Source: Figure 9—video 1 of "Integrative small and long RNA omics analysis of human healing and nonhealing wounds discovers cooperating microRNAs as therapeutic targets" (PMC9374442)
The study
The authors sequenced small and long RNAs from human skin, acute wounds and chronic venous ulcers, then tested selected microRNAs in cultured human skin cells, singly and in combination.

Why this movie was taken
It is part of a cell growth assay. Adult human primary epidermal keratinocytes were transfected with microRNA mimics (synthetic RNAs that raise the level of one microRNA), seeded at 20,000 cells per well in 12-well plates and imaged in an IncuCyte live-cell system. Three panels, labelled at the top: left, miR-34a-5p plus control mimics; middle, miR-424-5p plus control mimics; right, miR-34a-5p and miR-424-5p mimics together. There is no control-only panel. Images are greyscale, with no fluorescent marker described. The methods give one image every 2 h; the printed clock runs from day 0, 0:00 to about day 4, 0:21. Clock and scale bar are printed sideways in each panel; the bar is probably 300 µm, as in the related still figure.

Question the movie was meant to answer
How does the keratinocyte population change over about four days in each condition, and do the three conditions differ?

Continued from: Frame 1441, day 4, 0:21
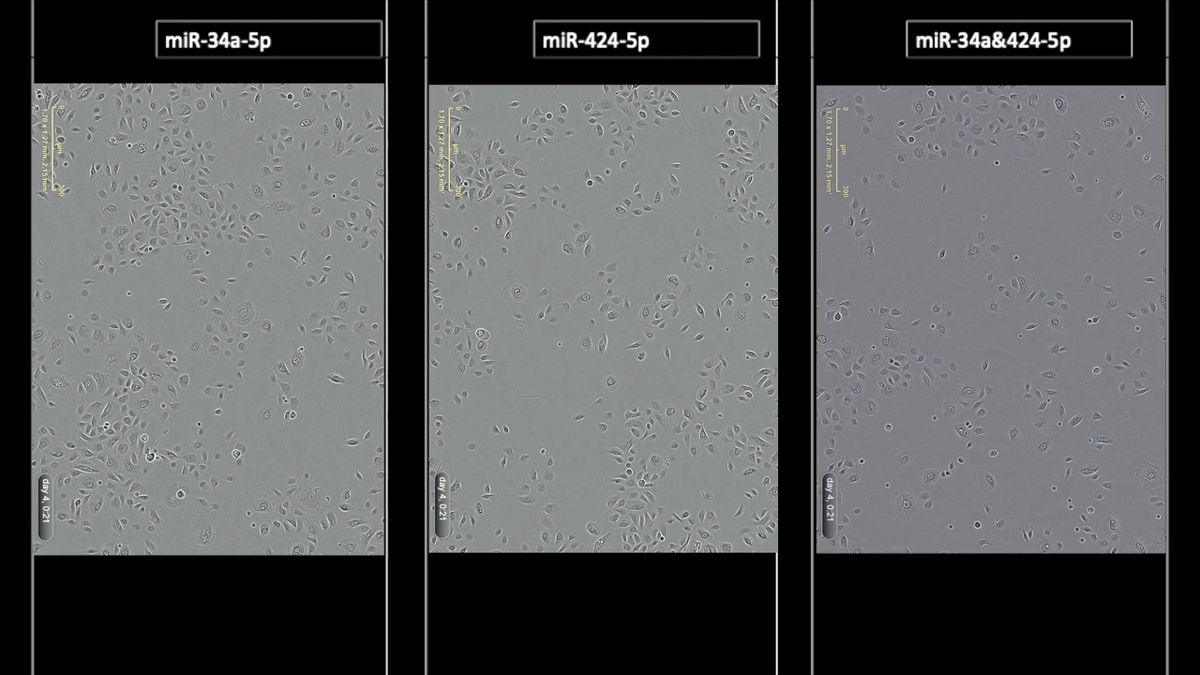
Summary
Primary keratinocytes attach, crawl, form reversible contacts and divide, so density reflects division, migration across field borders and cell loss. At day 0, 0:00 all three populations are sparse, about 80 to 90 cells per field with miR-34a and 65 to 80 in the other two. Growth is then nearly continuous rather than delayed to day 2. It is slow on the first day with miR-34a and the combination (about 1.2- to 1.3-fold), faster with miR-424 (about 1.5-fold), and mostly 1.2- to 1.7-fold per day afterwards. Divisions are visible: a lone miR-34a cell rounds up at day 2, 4:21 and is replaced by a flattening pair at 6:21, and miR-424 cells probably divide around day 3, 10:21 to 12:21. Combination cells repeatedly gather and disperse while also accumulating, for example from day 1, 12:21 to day 2, 0:21. Colonies in all conditions tighten and loosen within hours. By day 4, 0:21 none is confluent. miR-34a and the miR-15/107 family, which includes miR-424, are known elsewhere to repress G1 drivers such as cyclin D1 and CDK6 [PMC3120797, PMC6394552], so slowed G1 progression is plausible, but this movie does not show that mechanism.

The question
The movie answers it partly. Keratinocytes increase in every condition. Final counts are about 370 with miR-34a, 315 with miR-424 and 215 with the combination, but relative to their own starts the two single mimics grow equally, about fourfold (doubling time near 41 h), and the combination a little over threefold (near 51 h). The single-mimic density ranking therefore mostly reflects the starts. The combination's deficit is modest and not constant: it grows slowest over the first day and again early on day 3, but at least as fast as the others over the last half day or more. With 60 to 90 cells at the start and one field each, chance and migration could produce part of it. Stronger restraint by the pair is suggested but unproven, and additivity or synergy cannot be judged here, although miR-34a and miR-15a/16 act synergistically on the cycle in lung cancer cells [PMC3120797]. Without a control-only panel, the movie cannot show that either single mimic slows growth. Replicate wells with counts are needed.

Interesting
1. Colonies assemble and disperse within hours, such as the miR-424 central colony between day 2, 0:21 and 10:21. Junctions may be immature, perhaps because keratinocyte medium is often low in calcium. The behaviour is clear; the cause is a guess. Raising calcium while tracking cells and imaging E-cadherin would test it.

2. Very broad, granular cells persist beside small cells, notably with miR-34a at day 3, 14:21 and day 4, 0:21. They are also common with the combination at day 4, 0:21, and some appear with miR-424. They could be senescent, differentiating or polyploid. I am confident they exist, but not of their state or that the mimics cause it. EdU, senescence-associated β-galactosidase, involucrin and DNA-content staining, against control mimic, would test this.

3. Probable divisions continue under every mimic, and growth with miR-34a and the combination quickens after the first day. Cells may take up unequal doses or dilute the mimic as they divide, although recovery from plating could equally explain a slow first day. Confidence is low. Tracking lineages with a labelled mimic and a target-repression reporter would separate these.

